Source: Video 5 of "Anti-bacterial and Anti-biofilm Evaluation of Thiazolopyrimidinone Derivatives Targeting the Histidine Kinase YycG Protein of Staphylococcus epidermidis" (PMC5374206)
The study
The authors made derivatives of a compound (compound 5) designed against YycG, a bacterial sensor histidine kinase, and tested them on staphylococci grown in suspension and as biofilms.

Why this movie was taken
It is one of five movies of biofilm formation under flow: a DMSO control and four derivatives (H5-32, H5-33, H5-34, H5-35). Going by the listed order, this one is H5-35; no label in the frames confirms it. S. epidermidis ATCC 35984, a biofilm-positive strain, was seeded into a BioFlux microfluidic channel and left 1 h at 37°C to attach. Fresh TSB medium with the derivative at 2 × MIC (MIC: lowest dose with no visible growth in tube culture) then flowed through at 0.15 dyn/cm². Single-panel bright-field view, no fluorescent marker; 10× magnification is given for the matching figure. Images every 10 min for up to 16 h (97 frames). No clock or scale bar.

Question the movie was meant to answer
What happens to the attached bacteria, and does a biofilm form, during flow of medium containing the derivative?

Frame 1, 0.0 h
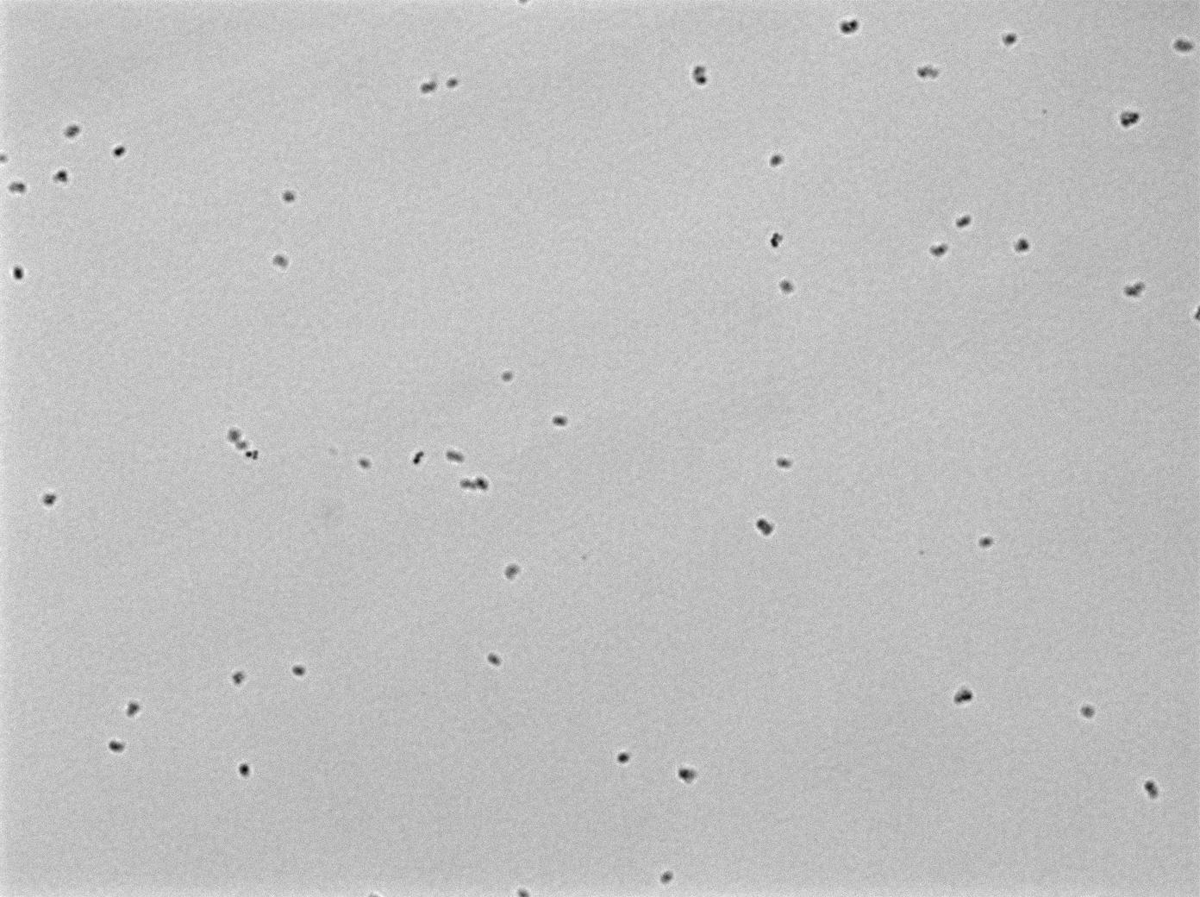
Staphylococcus epidermidis cells have settled on the floor of a flow channel and sit at the first step of biofilm formation, attachment without accumulation. Roughly four to five dozen separate units are scattered over otherwise bare surface. Many are two-lobed, which fits cocci that stay joined after dividing, and a few are short chains or clumps of three or four cells; none is yet a microcolony. Unlabelled cells appear dark because they refract light, so contrast cannot tell living from dead.

In other work, this strain first holds on through surface proteins and the autolysin AtlE, then divides and glues its daughters together with the polysaccharide PIA, made by the ica genes, plus proteins such as Aap and extracellular DNA. YycG (WalK) is a membrane histidine kinase that phosphorylates YycF (WalR), which controls the hydrolases that open the wall for growth and separation; the pathway is essential in staphylococci.

The experiment asks whether these founders can still grow and build a biofilm when nutrient medium brings the derivative at 2 × MIC. That dose was set on suspended cells, and attached ones may tolerate more. With weak shear, founders could divide in place, stall, lyse or detach. This frame is the baseline and shows no drug effect yet.

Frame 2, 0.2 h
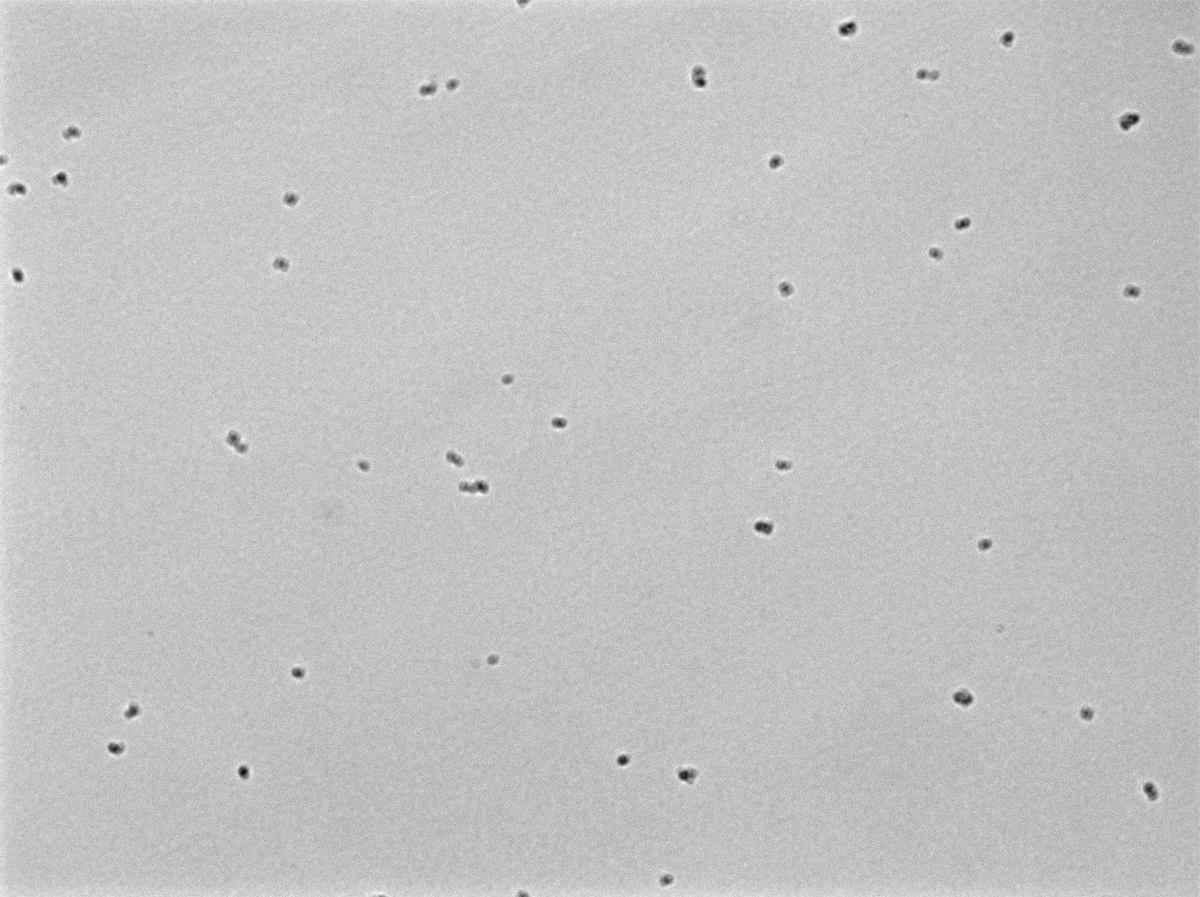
The founder population is being thinned by detachment: about eight of some fifty attached units vanished within this single 10-minute step, and a small group at the end of one chain went too, while its neighbours held. Whole pairs disappear from scattered places and leave bare surface, which fits flow stripping the most loosely bound cells before they are anchored by matrix. Lysis could also remove cells, but no ghosts or debris remain, and ten minutes is short for a wall-regulation block to kill. Early wash-off would probably happen without the drug as well, so this cannot be credited to the derivative.

Most survivors keep their positions. A few pairs look turned or more compact, and one near the upper right went from two lobes to one, so it either tipped upright or lost a partner; such pivoting suggests attachment at only a few points. No unit has clearly gained cells, but ten minutes is less than a typical staphylococcal doubling time, so growth remains untested.

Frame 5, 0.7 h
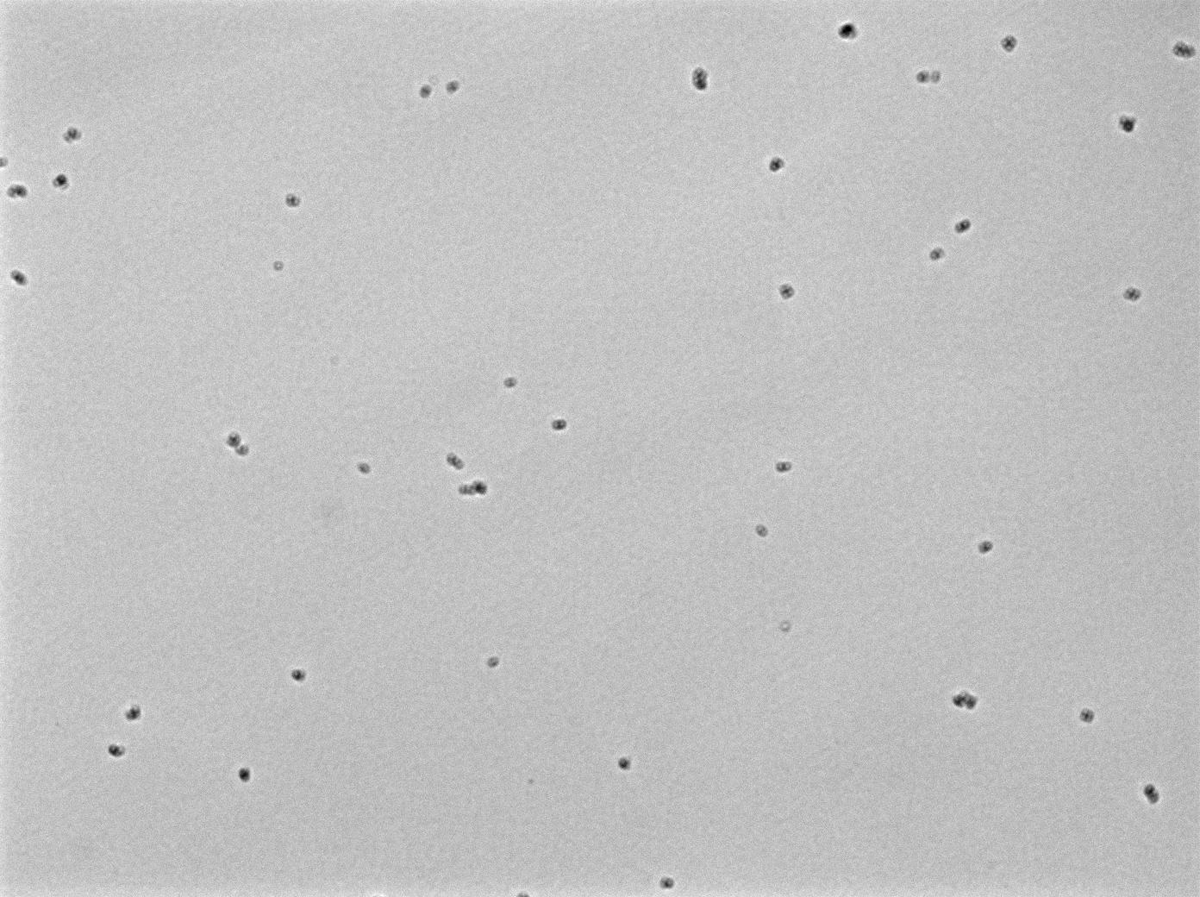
Detachment has slowed sharply, and the founders now lose partners more often than whole units. Only two units disappear completely in this half hour, a clump in the lower field and one at the upper edge, against about eight in the ten minutes before, which fits the loosest cells having already been stripped.

Elsewhere clusters come apart. The pair at upper left shrinks to one pale coccus, and a dark clump right of centre drops to a small pair while a dark unit sits briefly nearby, possibly the shed piece, before leaving. Other newcomers also stay for less than one interval, so cells still reach this surface but rarely hold, and little matrix probably binds neighbours yet. The pale, ring-like remnants could be single cocci or emptied walls; bright field cannot decide.

One lower-right clump opens into two adjoining pairs, and several units look more lobed, hinting at septation, though pivoting or focus could do this. No microcolony has started, but at roughly one doubling time this does not yet show inhibition.

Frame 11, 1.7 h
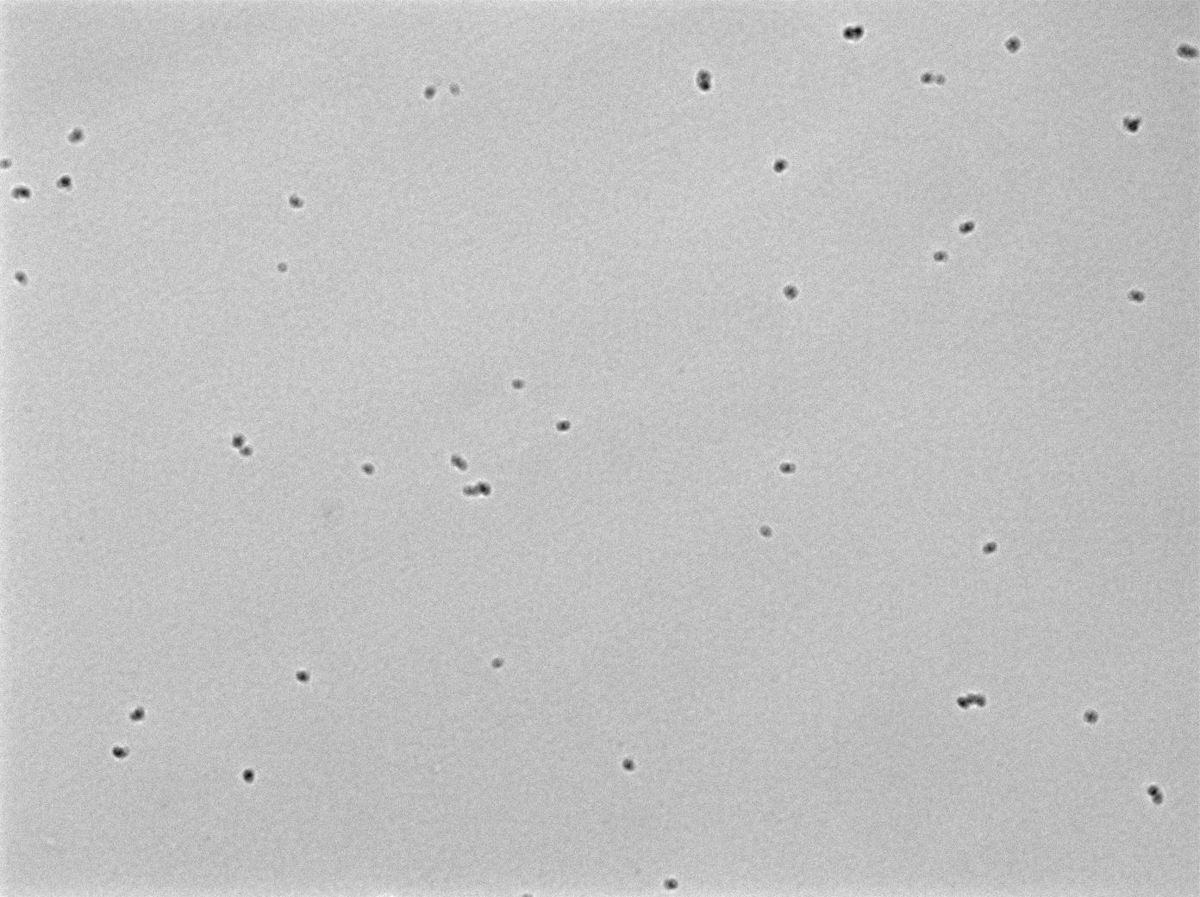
The attached founders now mostly stay in place but do not multiply. No whole founder clearly leaves in this hour. The losses are partners within groups: the unit beside the pair near the upper edge becomes smaller and paler by 0.8 h, and the dark pair at the left edge loses a partner by 1.3 h. A ring-like newcomer in the lower right-centre, present only at 0.7 h, is gone ten minutes later, so recruitment again fails. The weakest-held cells have probably been shed, leaving a better-anchored remainder.

No unit clearly gains cells. The compact cluster at the top opens into a side-by-side pair and the two joined pairs at lower right straighten, which fits pivoting or separation of existing cells. This weakens my earlier hint of septation from the extra lobes. In the paper's DMSO control movie, some founders have already grown into clumps and rows of several cocci by 1.7 h, so a lag imposed by the channel or medium is unlikely and the stall here points to the treatment. Blocked wall remodelling through YycG could cause it, but slow recovery or flow-shed daughters remain possible. There is no sign of widespread lysis, and cells that stay attached may be alive or dead.

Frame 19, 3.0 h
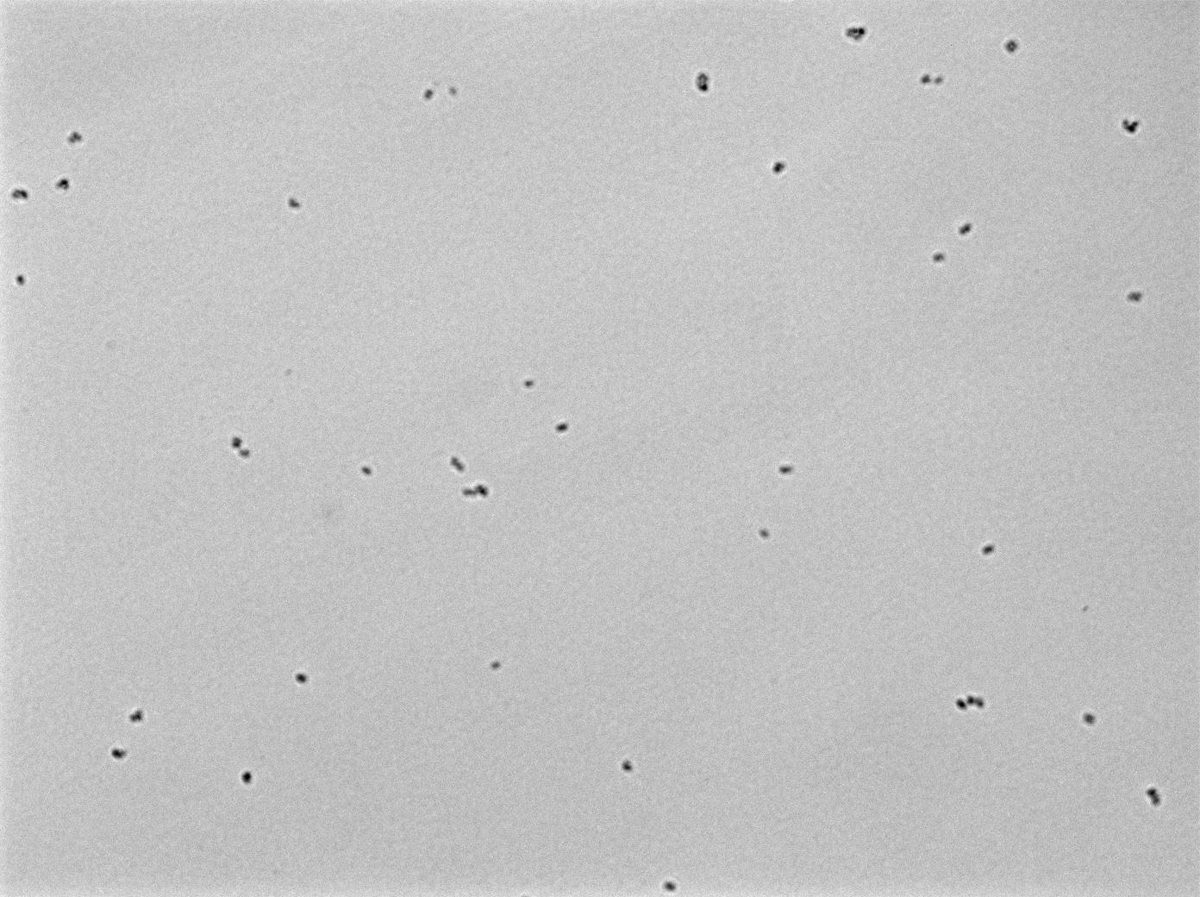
The founders are still eroding without being replaced: over 1.3 h four of just under forty attached units disappear, one after another. First the small pale coccus at the left edge goes, then the rounded unit right of centre, the pair at the upper right corner and finally a pale single in the upper left field. Each vanishes between frames without a visible ghost, which favours detachment over lysis in place. A faint unit near the centre shifts by about one pair-length around 2 h, then holds, so its adhesion probably slipped and re-formed.

The two units at the top and upper centre now show several lobes around a paler middle, and the lower-right chain resolves into three or more. The top and upper-centre groups cover only about a tenth more area or less than at 0.0 h, so the lobes are more likely older cells coming into focus than new septa. No microcolony has formed after 3 h, whereas in the DMSO control movie cells on the same kind of surface have by now built microcolonies of dozens of cocci. That makes arrest or severely slowed growth under the derivative the best reading, while YycG inhibition as its cause remains an inference.

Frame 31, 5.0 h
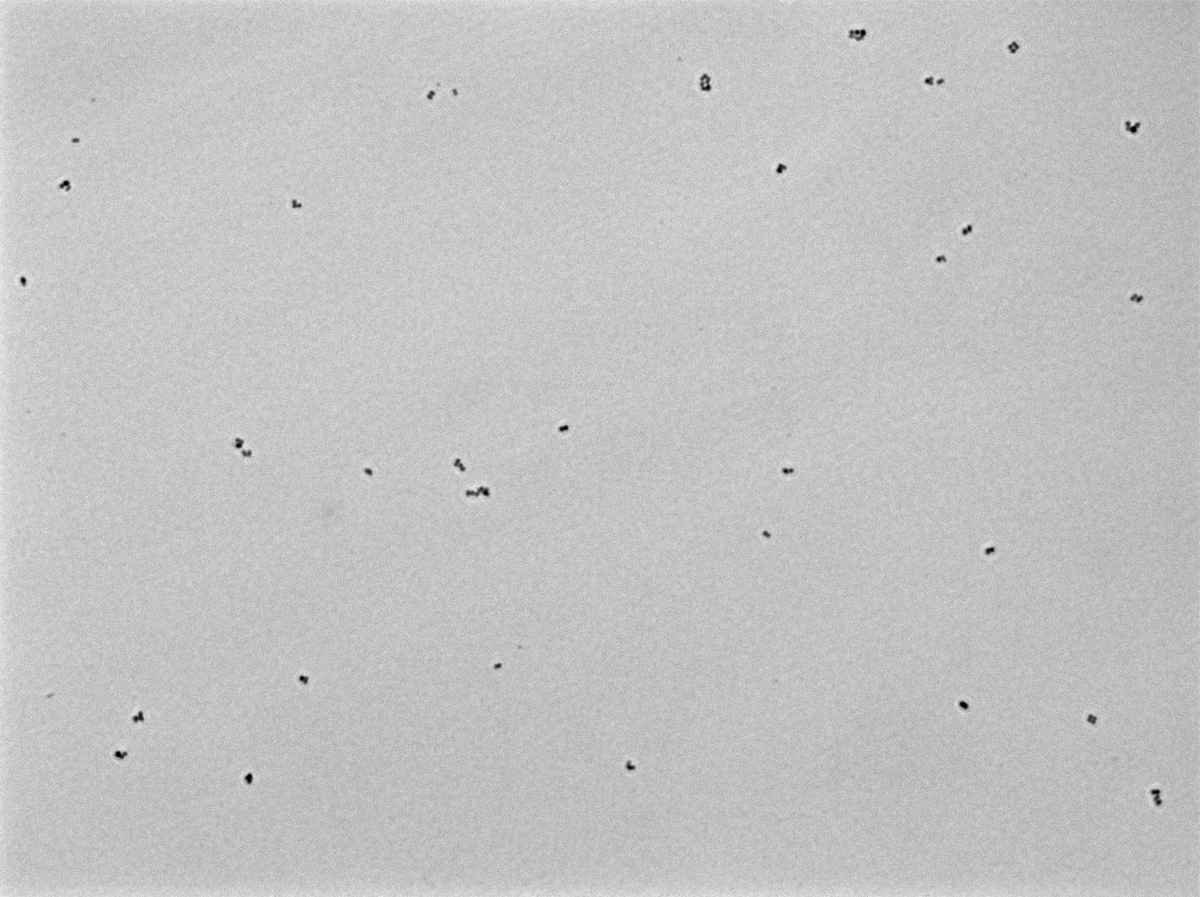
The attached population is still shrinking, and it now loses pieces of groups as well as whole units. Three of about 35 units leave: a central pair before 4 h, then a group at the left edge and a unit at the bottom edge shortly after. A cluster at upper left is cut to a small pair. In the lower-right chain, a gap opens between the left pair and its neighbours, and by 5 h the neighbours are gone while the pair stays put. The junction between them probably gave way, which suggests little PIA or other matrix glues cells together. No debris marks the loss, again favouring detachment.

The rounded units at lower right and upper right now resolve into four cocci, as staphylococci form by dividing in alternating planes. Their outlines did not enlarge and focus sharpened everywhere, so these tetrads may be old; the lobes I noted at 3 h are likewise weak evidence for septation. With no microcolony after 5 h, a simple lag becomes less likely than sustained growth arrest, though viability and mechanism remain untested.

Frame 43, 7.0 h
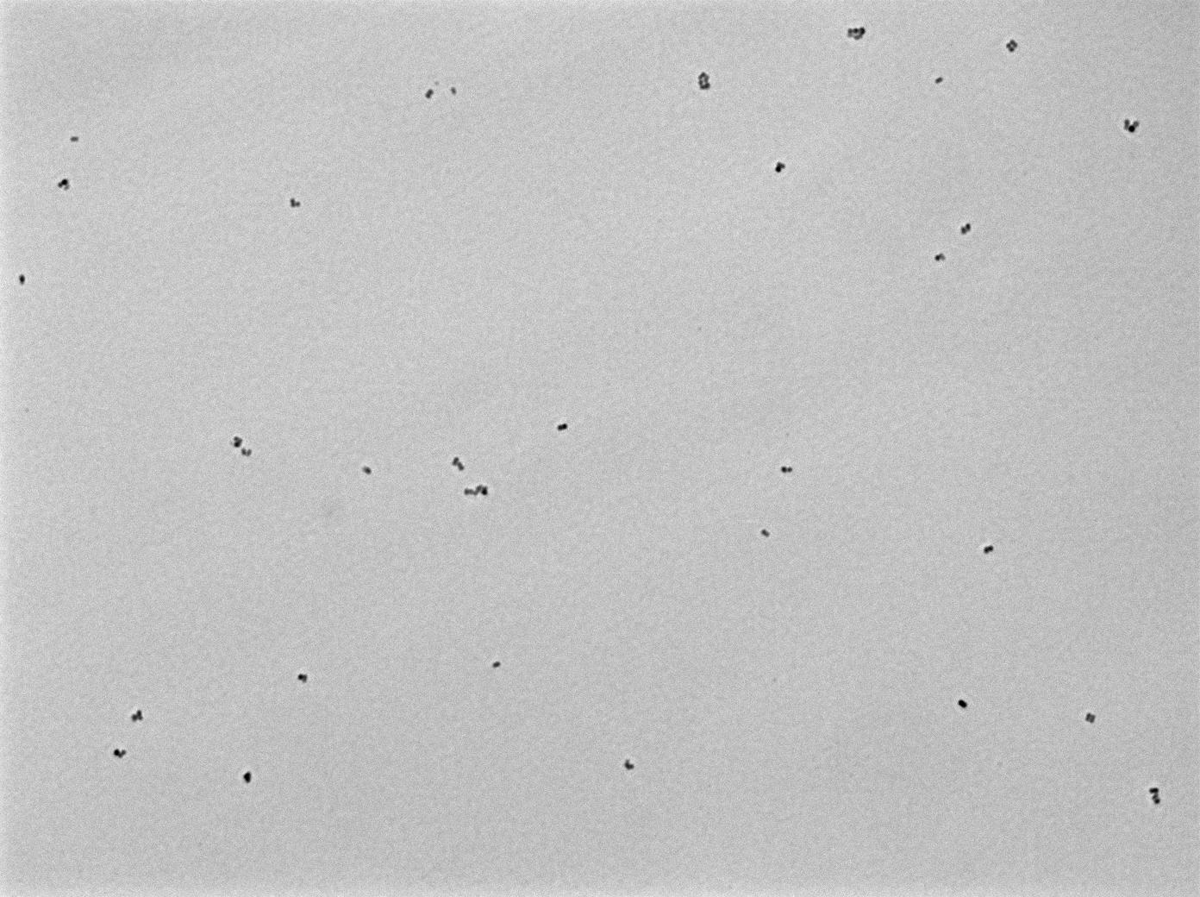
The remaining founders are almost static, neither multiplying nor being stripped at the earlier rate. Only one whole unit is lost in these two hours, a small group near the right edge that looks like two joined pairs, while the short row at upper right loses its larger part and keeps one small remnant. Both losses fall between 5.7 and 6.0 h, so a brief flow disturbance is possible, but two events cannot separate that from chance. The row breaking apart again suggests weak cell-to-cell cohesion, whereas the roughly 30 units left seem anchored well enough for this shear.

No tetrad, pair or chain visibly gains cells over the last hour or the whole interval. Even at a slow one-hour doubling, a founder could have produced about a hundred descendants by 7 h, so sustained arrest is now well supported unless nearly all daughters are washed away. The cells keep compact, dark outlines without obvious swelling or lysis, which fits a growth block or death with walls intact. Whether YycG inhibition causes it remains untested here.

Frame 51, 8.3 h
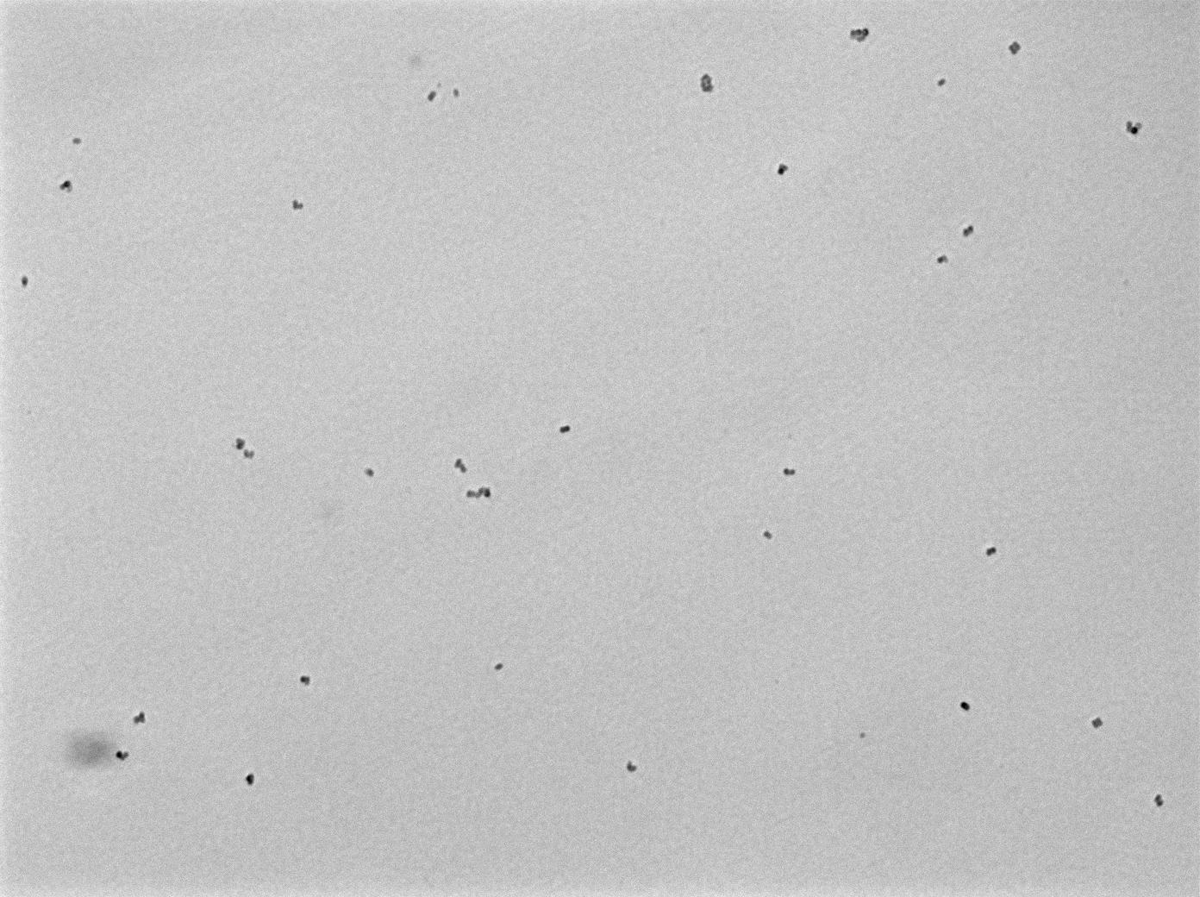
The founders remain growth-arrested but stay attached: all of the roughly 30 units persist through these 1.3 h, and none visibly gains cells. The one clear loss is again part of a group. The pair of units at the lower right corner sheds its upper member between 7.8 and 8.2 h while the lower one keeps its grip, so bonds between neighbours seem to fail more readily than the remaining bonds to the surface, as would be expected if little matrix had been made.

The nearby tetrad slips about one cell width early in the interval and turns into a diamond without losing cells. Its four cocci are therefore still joined by their walls, but its surface adhesion is probably patchy and can re-form.

A large blurred body beside the lower-left cells appears only at 8.3 h and lies out of focus. It is more likely passing material, perhaps a drifting cell clump, than a microcolony, which would enlarge gradually from an attached founder.

